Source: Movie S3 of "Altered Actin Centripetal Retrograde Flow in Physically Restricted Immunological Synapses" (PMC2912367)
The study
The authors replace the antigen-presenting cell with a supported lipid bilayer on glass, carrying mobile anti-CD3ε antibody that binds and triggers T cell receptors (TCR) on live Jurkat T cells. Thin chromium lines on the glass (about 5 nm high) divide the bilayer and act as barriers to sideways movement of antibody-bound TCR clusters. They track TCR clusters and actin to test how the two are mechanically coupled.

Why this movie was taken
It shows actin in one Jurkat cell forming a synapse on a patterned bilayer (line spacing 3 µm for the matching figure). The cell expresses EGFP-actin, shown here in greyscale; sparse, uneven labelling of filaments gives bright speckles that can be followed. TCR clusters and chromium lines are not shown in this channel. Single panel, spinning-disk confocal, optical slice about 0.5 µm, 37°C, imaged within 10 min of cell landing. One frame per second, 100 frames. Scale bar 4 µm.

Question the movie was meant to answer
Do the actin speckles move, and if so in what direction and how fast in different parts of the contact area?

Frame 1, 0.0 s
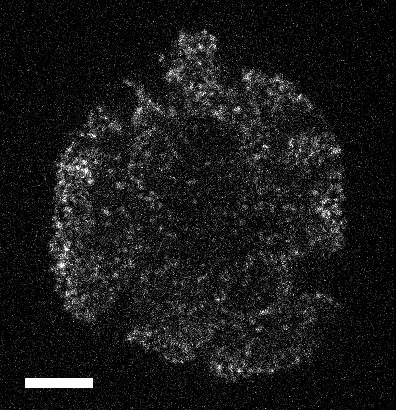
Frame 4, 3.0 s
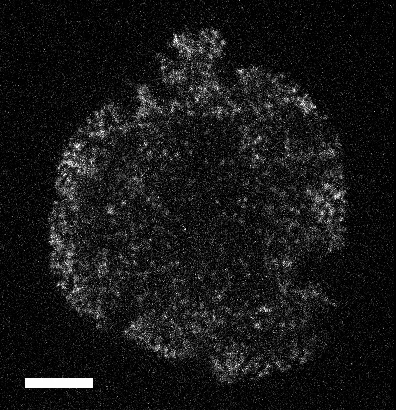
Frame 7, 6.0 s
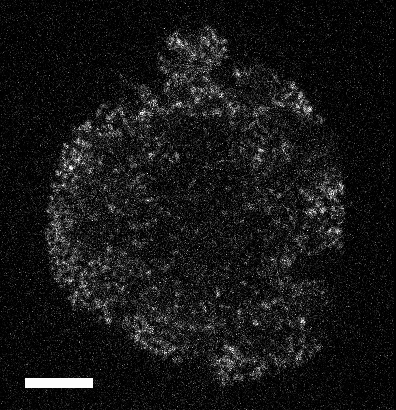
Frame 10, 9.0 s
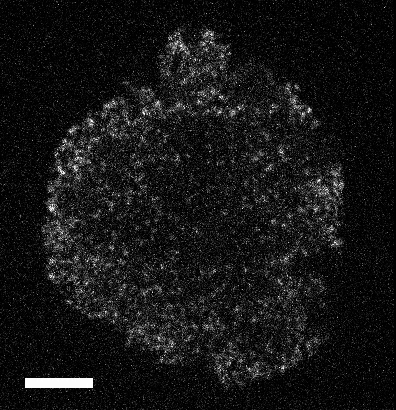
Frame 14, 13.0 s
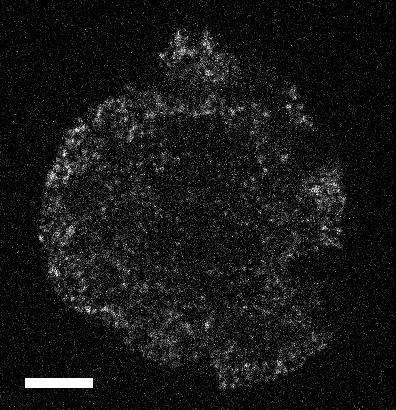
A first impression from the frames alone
A sharp step in the lower margin keeps the same position for about 45 s, roughly in line with one side wall of the lobe. Seen: the lower sector starts at an abrupt corner whose position along the margin changes by only a few tenths of a micrometre from 0 to about 48 s, while actin on both sides appears, fades and flows. A bright EGFP-actin spot sits on the corner at 33 s. On the opposite side of the cell the lobe's side wall starts in nearly the same line. It wanders by about 1-1.5 µm early on, then forms a steep border with an empty sector from about 28 to 65 s. Both borders run roughly perpendicular to the straight actin row at the lobe's base. Established: free lamellipodial edges normally shift sideways as waves of assembly pass. Inference: a fixed feature, such as a barrier, clusters held along it or an adhesion, may limit lateral spread of protrusion, dividing the rim into sectors. The notes treat the lower notch as ordinary edge fluctuation. The alignment of the two borders could be chance.

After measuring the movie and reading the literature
Stationary step in T cell rim, no barrier
In one spreading T cell a sharp step in the rim stays within about 0.75 micrometre for some 45 seconds, but the barrier lines run across it rather than along it, and nine other rim borders in the same cell were also long-lived, so a barrier is not needed to explain it.

Limits first. This is one step in one cell. The decisive tests (plain-bilayer cells, line and TCR images matched in time, other rims) cannot be run: neither other movie shows a comparable rim. The cause is therefore untested.

What is seen: the cell pushes its rim outward unevenly, and in the lower rim one sector protrudes about 1.5 µm beyond its left neighbour. The step's left face creeps from x = 223 to 211 px over 30-35 s and is at 215 px at 45 s, a range of about 0.75 µm; it is lost after about 48 s. Field drift is too small to matter. The bright spot near 33 s is the last actin of that sector's left edge. The supposed partner, the lobe's right wall, wanders about 2 µm and is 1.3-1.5 µm off the step's line at 40-45 s. The alignment is loose.

The reader proposed a fixed barrier limiting sideways spread. The Fig 4A inset of the same cell shows nearly horizontal chromium lines with TCR clusters gathered along them. Mapped by hand, assuming the inset shows the full panel, TCR rows meet the straight actin rows within about 0.5 µm. The lines cross the step face and the lobe wall, so they cannot be walls along them. No cluster appears at the mapped corner, though the inset's timing is unstated.

Is the step special? Of 42 tracked borders, 10 lasted at least 12 frames, the step among them as third longest; 15 lasted 4-11 frames. Patterned-side borders are no closer to lines than shifted line maps give: 1 of 9 within 0.5 µm, and 25-47% of shifts do as well across nine settings. Against an ordinary origin, only 1 of 10 long borders lies over plain bilayer, where I estimate 39% of the rim. So persistence without lines rests on one event. I infer ordinary out-of-phase protrusion, at about 75%.

A weaker possibility survives. The lowest line runs roughly along the lower margin. The left margin approaches it and stays within about 0.25 µm at 30-60 s. But the neighbouring sector crosses it by 0.6-1.1 µm, the left margin does not tilt with it, registration error is as large, and Fig S2 shows no effect of lines without anti-CD3.

The paper plots the step in Fig 4A but does not discuss it. The nearest opened outside work concerns general leading-edge fluctuation.

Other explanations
(1) Line or cluster row along the step blocks lateral spread: about 4%. Against: line direction, no cluster at the mapped corner, no excess of borders near lines. For: long borders are mostly on the patterned side (9 of 10). Inset timing is unstated, so a cluster during 0-48 s is not excluded. (2) Lowest line (line 6), roughly along the margin, weakly stops protrusion left of the step: about 8%. For: mean left margin goes from 1 µm inside the line at 0-10 s to within 0.25 µm at 30-60 s; the right margin is also back within 0.15 µm at 65-80 s. Against: left margin is 1 µm short when the step is sharpest, right sector crosses by 0.6-1.1 µm at 25-55 s, left margin does not tilt with the line, registration error about 0.5 µm, and Fig S2 (one cell, no anti-CD3) shows similar flow over lines. (3) The patterned area as a whole favours long-lived borders: about 7%; for: 9 of 10; against: the two sides of the cell differ in brightness and activity, borders are not independent, counts tiny. (4) Unseen adhesion or membrane anchor at the corner: about 5%; the persistent spot fits; anti-CD3/TCR is stated as the only linkage. (5) Drift or display artefact: under 1%.

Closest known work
Nearest opened: PMC2912367, same movie; Fig 4A plots the step without comment, inset shows lines crossing it. Left as new: only the step's measured persistence and the border-to-line comparison, in one cell. PMC9033267 (opened at keyword passages): leading-edge fluctuations in HL-60 cells arise and relax, with lateral filament spreading smoothing them; it contrasts these with slower protrusion-retraction cycles in other cells. Same process class; differs in cell and time scale, and its smoothing does not itself explain a lasting step. PMC2535565 (keyword passages): protrusion and retraction linked to focal adhesions; no T cells or lateral borders. PMC8479871 (keyword passages): contact perimeter pins PIP3 waves in Dictyostelium; no protrusion border. PMC12936205 (search abstract only): outward microcluster movement with actin waves.

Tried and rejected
Corrected: my first report gave 2 of 9 borders within 0.5 µm of a line; the computed count is 1 of 9. Lateral barrier along the step: rejected by line direction. Step at the left end of the line array: mapped ends are at x about 154, 3.5 µm left of the corner. Right-hand lobe confined to one lane: its line-frame extent is about 176-262 px, 5 µm against a 3.8 µm pitch, and its upper edge drifts; only its lower edge sits near a line/cluster row. Threshold-mask margins were noisy and replaced by profile crossings, which still have outliers (x 205 and 235 at 30-35 s) and fail at the right end after 80 s. Not possible here: rim statistics over other cells, plain-bilayer cells, or per-frame TCR registration.

